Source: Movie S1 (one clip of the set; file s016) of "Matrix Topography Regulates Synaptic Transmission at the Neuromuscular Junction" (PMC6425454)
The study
The authors grow mouse skeletal myoblasts (primary or the C2C12 line) into myotubes on Matrigel-coated poly(urethane acrylate) that is flat or has grooves 200 or 1600 nm wide. Mouse cortical neural stem cells are then plated on the myotubes and cocultured; controls have myotubes only.

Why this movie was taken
It belongs to the functional tests, in which cultures are filmed on an inverted microscope while glutamate (an excitatory neurotransmitter) or curare (a blocker of acetylcholine receptors) is added. Not known for this file: the myoblast type, the substrate, the drug, when it was added, and whether neural cells are present. Single panel, transmitted-light colour camera, no fluorescent marker. A small clock at top right is hard to read but appears to run from 0 to about 1 min 13 s. The methods give 30 fps; many frames are repeats. No scale bar.

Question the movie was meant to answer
Is there any movement of the myotubes, where and how often, and does it change during the recording?

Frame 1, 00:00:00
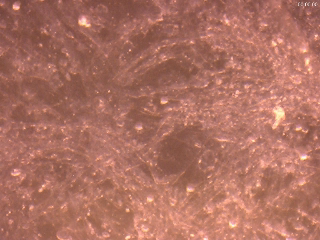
The culture is a crowded sheet of skeletal muscle cells in which myoblasts have fused into multinucleated myotubes, possibly with neurons derived from neural stem cells on top. In a working myotube, acetylcholine opens nicotinic receptors and depolarises the membrane. The voltage sensor Cav1.1 then opens RyR1, calcium leaves the sarcoplasmic reticulum, and myosin pulls on actin until SERCA pumps the calcium back. Cultured myotubes can also fire and twitch without any nerve. Glutamate should act mainly on neurons, which could then release acetylcholine onto the muscle. Curare should silence only the contraction that depends on acetylcholine receptors, so a change in twitching would test for a functional nerve-muscle link.

At the start the cells form a dense, probably multilayered mat. Long refractile strands, likely myotubes and their edges, curve and fan around darker, thinly covered gaps rather than sharing one axis, so local tension and crowding seem to shape their course here; this alone does not identify the substrate. Scattered bright, round bodies are probably loosely attached or dying cells, and the large irregular clump may be a cell aggregate or debris. Without a label, neurons cannot be told from thin muscle processes. A single frame cannot show whether any myotube is contracting; the clump and bright bodies can serve as markers of pulling on the sheet.

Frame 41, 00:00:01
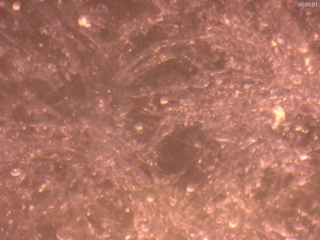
Over this first second no myotube shortens enough to see by eye. The strands arching around the thinly covered gaps keep their course, and the clump and rounded cells hold their places. Image quality drops sharply at the end with no common displacement, so that change is not contraction. It also hides any pull of a few hundredths of a rounded cell's width, the size that a myotube buried under other cells might produce at the surface.

Only about three new images arrive per second. In cultured rat myotubes, a twitch takes about 0.24 s to peak and as long again to half-relax, as released calcium drives myosin and SERCA clears it (PMC2883552), so each twitch would leave one or two displaced images. One second is too short to separate a rhythm from noise, and it serves only as a starting reference.

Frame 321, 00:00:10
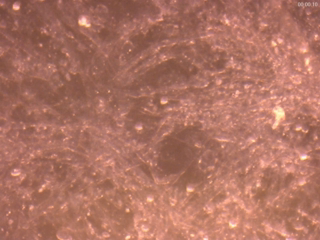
At least one myotube is twitching rhythmically. A straight, narrow line about two and a half times as long as the large gap is wide, running between the short bright strand at the gap margin and the clump and crossing the slanting surface strands, shortens and relengthens about 1.2 to 1.3 times a second. Its two ends move toward its middle together in each brief phase, then rest apart for longer, as expected if calcium release drives myosin and SERCA then restores rest. Each end moves only a few hundredths of a rounded cell's width, so the eye sees a still sheet.

A second line, along the fine process crossing the large gap and into the tissue beyond both its ends, moves with a different rhythm. At three images per second, a true rate near 1.8 per second would look the same. The gap margins, clump and rounded cells stay put, so the muscle is active without deforming the whole mat. Nothing yet says whether nerves or the myotubes' own firing set the pace.

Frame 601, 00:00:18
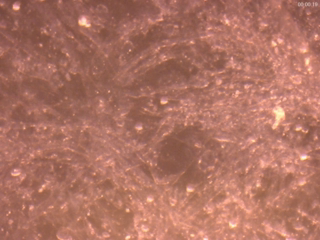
The myotube between the gap-margin strand and the clump keeps twitching from 10 to about 19 s, at about 1.25 per second and with unchanged strength. The line along the fine process across the large gap also keeps moving, its two ends together, so that process is probably part of a myotube, or tied to one. At the far margin of the gap, a third, shorter site moves to its own beat.

The three sites do not keep time with one another. A shared nerve input or electrical coupling through the sheet should have made them fire together, so each myotube is probably paced separately, by its own membrane or by its own input. The regular beat of the first site favours an intrinsic pacemaker, but a guess is all this allows. The surrounding strands and the clump do not follow, so the force is small or is taken up by attachments close to each myotube.

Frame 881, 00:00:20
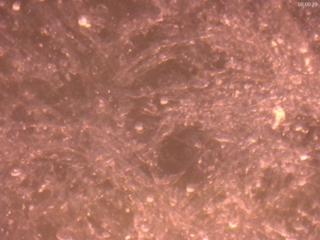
All three contractile sites stay active from 19 to about 29 s. The clump-side myotube slows very slightly, from about 1.27 twitches per second early on to about 1.23, while each twitch stays as large. The fine process across the large gap moves with its own rhythm, by too little to tilt it visibly, and the margin site opposite keeps its separate beat.

A slow easing of rate without loss of strength fits a pacemaking membrane settling, perhaps as the dish cools or adapts on the stage, better than fatigue, which should weaken the twitches. At three images per second, the true rate could instead be near 1.8 per second and rising slightly. No onset or arrest marks the arrival of a drug so far. The stretch therefore supplies a baseline of ongoing twitching against which any later change can be judged.

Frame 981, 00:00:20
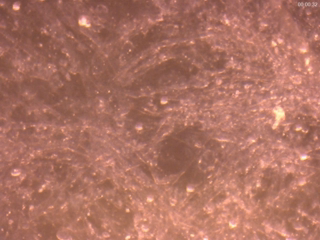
The twitching continues from 29 to 32 s on the in-frame clock. The clump-side myotube contracts about 1.2 times a second with no missed beat, and the site along the fine process and the one at the far gap margin keep their own rhythms. The process, the V-shaped strands at the gap's lower margin and the nearby rounded cells look fixed because each pull is only a few hundredths of a rounded cell's width.

The clump-side myotube returns to its relaxed length between beats, so SERCA clears calcium before the next release and the twitches do not fuse into a tetanus. No sheet-wide wave accompanies them. The activity is thus confined to a few separately timed myotubes. Without a known drug or a marker for neurons, it cannot be called nerve-driven.

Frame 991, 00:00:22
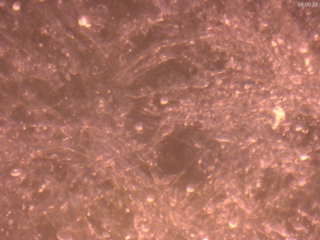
The clump-side myotube goes from relaxed to contracted within this clock second (about 32 s), as one more beat of its steady rhythm. Over the same step, the fine process across the large gap and the site at the far gap margin swing the opposite way, from contracted toward relaxed. Neighbours only a short distance apart can therefore be in opposite phases.

That independence argues against one synchronous nerve volley or electrically coupled firing across the sheet. The interval holds only about one new image, so it gives the direction of the change and not the time course of a twitch. The light through the dish dims by about 1% as the interval begins and runs, while the short bright strand, clump and rounded cells keep their spacing. The dimming is not muscle movement; something outside the sheet, such as a hand or pipette, may be shading it.

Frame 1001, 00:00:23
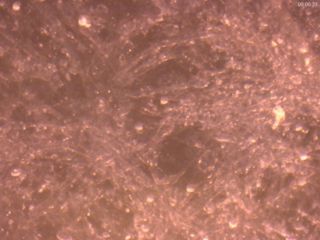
The clump-side myotube relaxes as the in-frame clock passes from 32 to 33 s, following the contraction just before, as SERCA returns calcium to its store. The fine process across the large gap stays relaxed, while the small site at the far gap margin contracts. The beats remain separately timed.

The short bright strand, clump and rounded cells keep their distances. The light dims a little further, without any shared displacement among the cells, and the mat looks slightly crisper. Shading of the dish would explain this and contraction would not. If an experimenter is about to add something to the dish, the muscle has not yet responded: each beat falls where the earlier rhythm predicts.

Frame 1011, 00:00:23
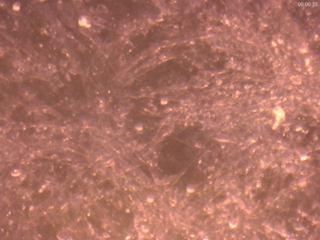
The whole sheet is jolted within this clock second (33 s). Every strand, gap margin and rounded cell moves in the same direction by the same small amount, about a twentieth of a rounded cell's width, in a single step. A shortening myotube would draw its neighbours toward it and fade with distance, so this uniform step comes from the dish or microscope being disturbed.

The clump-side myotube and the fine process across the gap are in their relaxed phase here, and the far-margin site has just relaxed. With the dimming of the light just before, the jolt probably marks a hand at the dish, possibly adding solution, although the movie does not show what was done. It gives a candidate time for a drug addition and a reason to distrust any displacement that begins with it.

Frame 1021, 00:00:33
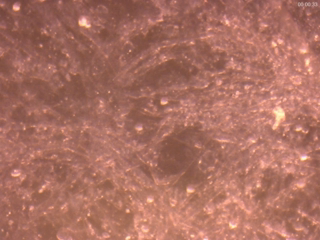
A loosely held rounded body is knocked aside as the sheet is jolted a second time at 33 s. The body beyond the brightest rounded cell slides about a third of its width along the slanting strands, toward the large gap, while the rest of the field takes one more small step together. The two small bodies touching it and the strands beneath do not follow, so the body is not being carried by a shortening myotube. It is probably a weakly attached or tethered cell pushed by moving fluid.

Both frames read 33 s. Moving fluid, the whole-field steps and the continued dimming fit solution being added or the dish being touched. Meanwhile the clump-side myotube makes its expected contraction, as do the fine process across the gap and the far-margin site, so the disturbance itself does not stop the twitching.

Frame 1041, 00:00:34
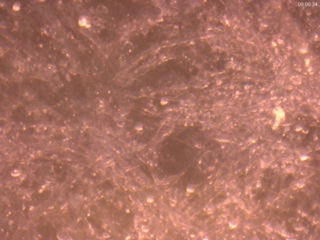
The clump-side myotube relaxes and contracts again as the clock passes from 33 to 34 s, so its beat carries through the disturbance without a pause. The fine process across the large gap and the far-margin site also keep moving.

The displaced rounded body drifts a little farther at first, to about two-fifths of its width from its starting place, then just begins to return. Its motion is a single slow excursion, unrelated to the myotube's cycle, which fits a loosely tethered cell pushed by fluid and pulled back by its attachment. The whole field has stopped stepping and holds its new position. If glutamate has entered, no burst follows within this second; if curare has, twitching has not yet ceased. A drug added to the dish would, however, need time to mix and reach the cells.

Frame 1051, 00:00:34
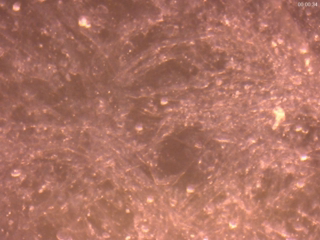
The clump-side myotube relaxes again within the same clock second (34 s), completing another beat on schedule. The rounded body near it creeps back by only a few hundredths of its width and still sits more than a third of its width from its starting place. Its slow return, over a time in which the myotube completes a full relaxation, separates the two: the body recoils on a soft tether or settles in the fluid, and calcium-driven shortening explains the beat.

The light through the dish recovers, as if whatever shaded it has moved away. The clump and the short strand at the gap margin hold their places. This fraction of a second adds no change in twitching that could be assigned to a drug.

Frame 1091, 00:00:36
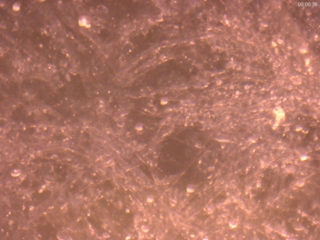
The three contractile sites keep beating as the clock runs from 34 to 36 s. The clump-side myotube holds its rate of about 1.2 per second and its strength, and both the fine process across the large gap and the far-margin site go on moving. The displaced rounded body glides back from nearly two-fifths to a little over a quarter of its width from its starting place. The smooth, one-way return again fits a tether or settling fluid.

The images come about three per second, enough to show that each site continues, but not the shape of single twitches. In a spinal-cord and myotube coculture, tubocurarine stopped contractions at once (PMC7599749). If curare was added at the disturbance, persistence here would mean either that it has not yet reached the cells or that this twitching does not depend on acetylcholine receptors. What was added, if anything, is unknown.

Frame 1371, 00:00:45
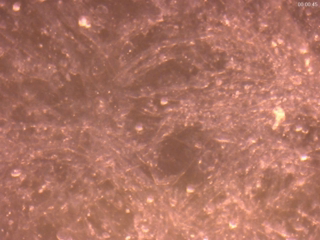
Rhythmic twitching goes on unchanged in the clump-side myotube from 36 to 45 s, at about 1.2 per second and the same strength as before the disturbance. The line along the fine process also keeps its strength. The site at the far gap margin beats as strongly, but perhaps less often; sparse sampling makes that uncertain.

A blocker of acetylcholine receptors should have weakened nerve-driven twitches, and added glutamate, acting through connected neurons, should have quickened them. Neither appears within about ten seconds of the jolt, so these myotubes are probably firing on their own, or nothing effective has reached them. The displaced rounded body returns to a bit over a fifth of its width from its starting place and stays there. A small free body drifts across the corner of the sheet away from the clump, a sign that the medium is moving, as it would be after an addition.

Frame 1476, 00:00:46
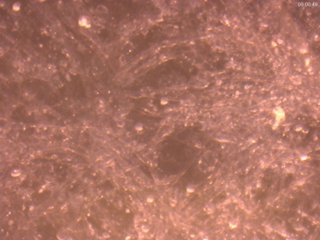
The clump-side myotube keeps its beat from 45 to about 49 s, at about 1.2 per second with no clear loss of strength, and the line along the fine process across the gap stays active. The far-margin site shows fewer contracted moments over these few seconds, too few to establish a slower rhythm.

The displaced rounded body no longer moves measurably and rests about a fifth of its width from its former place. It has probably found a new hold on the sheet, since a purely elastic tether would have brought it home. Toward the end a large, blurred round body begins to enter from the clump-side edge, above the plane of the sheet. It is probably a detached cell or clump of cells riding in the moving medium, and its passing shadow is not contraction. The twitching itself shows neither arrest nor excitation.

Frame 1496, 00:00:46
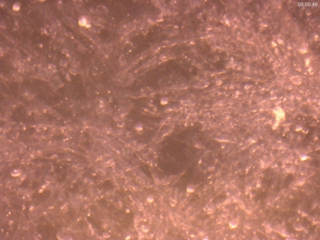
The clump-side myotube goes from contracted to relaxed within the same clock second (49 s), and the fine process across the gap moves in the opposite phase, contracting as its neighbour relaxes. The two therefore remain independently timed more than ten seconds after the disturbance.

Only about two new images fall in this interval, so it catches the two states of a beat but not the rise and fall between them. The clump, the paired bodies beside it and the short strand at the gap margin keep their spacing, because each pull is far smaller than any of these cells. The far-margin site relaxes along with the clump-side myotube here, a coincidence of phase in this beat and no evidence of coupling. What paces each myotube is still unknown.

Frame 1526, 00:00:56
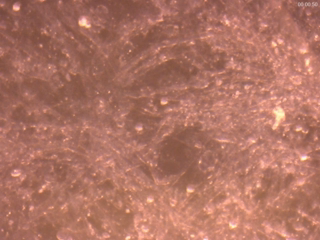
The clump-side myotube completes another contraction and relaxation as the in-frame clock passes from 49 to 50 s. The fine process across the large gap relaxes, then contracts by the end of the interval, and the far-margin site also contracts then. The process is no taut, passive thread, then: it moves with, and probably belongs to, an active myotube whose pull is too small to tilt it visibly.

The light dims briefly by less than 1% and recovers, without any step of the field, so the dish is not jolted again. The dimming could be a second shading by a hand or part of the passing floating body. The two bright rounded cells above the gap and the V-shaped strands below it hold their places. The twitching continues through the change in light, with no sign that a new stimulus has started or stopped it.

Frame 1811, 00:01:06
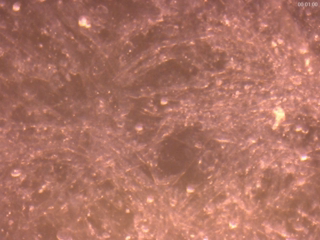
The clump-side myotube twitches on at about 1.2 per second from 50 s to 1 min 00 s, and the sites along the fine process and at the far gap margin also stay active. Strength is essentially steady, so calcium release and its clearance by SERCA are keeping up and there is no fatigue or fused contraction. No lasting speeding or arrest follows the earlier disturbance, now nearly half a minute old.

The large blurred body drifts across the clump-side strands above the sheet, moving at roughly a rounded cell's width per second, toward the arched strands. It shifts the light passing beneath it, which could be mistaken for a travelling contraction, but the cells below stay in place once it has passed. The knocked rounded body near the clump creeps a little closer to its old position.

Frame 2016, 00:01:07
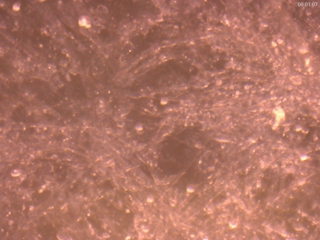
Twitching persists late in the recording, from 1 min 00 s to 1 min 07 s. The clump-side myotube beats at about 1.2 per second, the fine process across the large gap and the far-margin site still move, and none is clearly weaker than at the start.

Over the arched strands above the smaller gap, faint moving light and shade might suggest that another myotube has begun to contract. Its outline is a round, out-of-focus ring travelling steadily along one path, so it is the floating body passing overhead. The arches keep their curvature and ends after it moves on. The persistent current that carries it supports fluid disturbance rather than muscle as the cause of the earlier whole-field steps. The knocked rounded body near the clump slides nearer to its old place, still on a slow scale unlike a twitch.

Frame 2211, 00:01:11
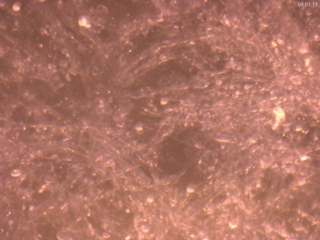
The myotubes are still twitching as the recording ends, from 1 min 07 s to 1 min 13 s. The clump-side myotube keeps about 1.2 beats per second at close to its starting strength, and the fine process across the large gap and the far-margin site remain active on separate rhythms. The floating body passes beyond the arched strands, whose curve is unchanged, and the knocked rounded body rests about a tenth of its width from its original place.

Over the clip, contraction is therefore weak, local and regular, and it outlasts the disturbance at 33 s by about 40 s. If that disturbance was curare, this twitching does not need acetylcholine receptors; if it was glutamate, these myotubes are not visibly speeded by it. A myotube firing on its own explains both possibilities most simply, but the identity of any addition and the presence of neurons remain unknown.

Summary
In a working myotube, depolarisation makes Cav1.1 open RyR1, calcium lets myosin pull on actin, and SERCA ends the twitch. Here that cycle runs steadily in at least one buried myotube and probably two more, although the sheet looks still to the eye. One myotube between the large gap and the clump shortens about 1.2 times a second, its ends moving toward its middle by a few hundredths of a rounded cell's width. A second site follows the fine process across the gap, and a third lies at the far gap margin. Each keeps its own time.

At about 33 s the light dims, the whole field steps sideways together, and one loosely held rounded body is knocked aside by two-fifths of its width. Free bodies then drift over the sheet. Something outside the muscle, probably a hand adding solution, disturbed the dish. The twitching carries on through it to 1 min 13 s. Drug, neurons and maturity remain unknown.

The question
Yes, myotubes move, in three places around and beside the large gap. The clearest one beats at about 1.24 per second before the disturbance and 1.22 after it, roughly 35 beats in the first half minute and 41 in the last, with unchanged strength. Only about three distinct images arrive per second, so a true rate near 1.8 per second would look the same. The fine-process site also keeps its strength; the far-margin site may beat less often after 36 s, but this is not established. There is no arrest, burst or contracture after 33 s. The knocked rounded body is not a contraction: it moves with the jolt, its neighbours do not follow, and it creeps back over tens of seconds, still a tenth of its width away at the end. The movie cannot show which drug, if any, was added.

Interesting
1. Neighbouring myotubes beat on separate rhythms. Separate intrinsic pacemakers are the simplest reading; separate nerve inputs are possible. In a coculture with spinal cord explants, tubocurarine stopped twitching at once and glutamate increased it (PMC7599749), and neither change is seen in the clearest myotube here. Calcium imaging with curare, then with a sodium-channel blocker, would tell nerve-driven from intrinsic firing.

2. The fine process across the gap moves together with tissue beyond both of its ends. It is probably a thin myotube spanning the gap, though it could be a strand tied to one. Staining for myosin heavy chain and neuronal tubulin would decide.

3. The clearest myotube shortens by only about 0.2% of its visible length at the surface, probably an underestimate because unmoving cells lie over it. Strong attachment or immature sarcomeres could both limit it. Faster imaging focused on that layer, with a myosin inhibitor as control, would give true shortening, settle the rate and confirm that myosin drives it.

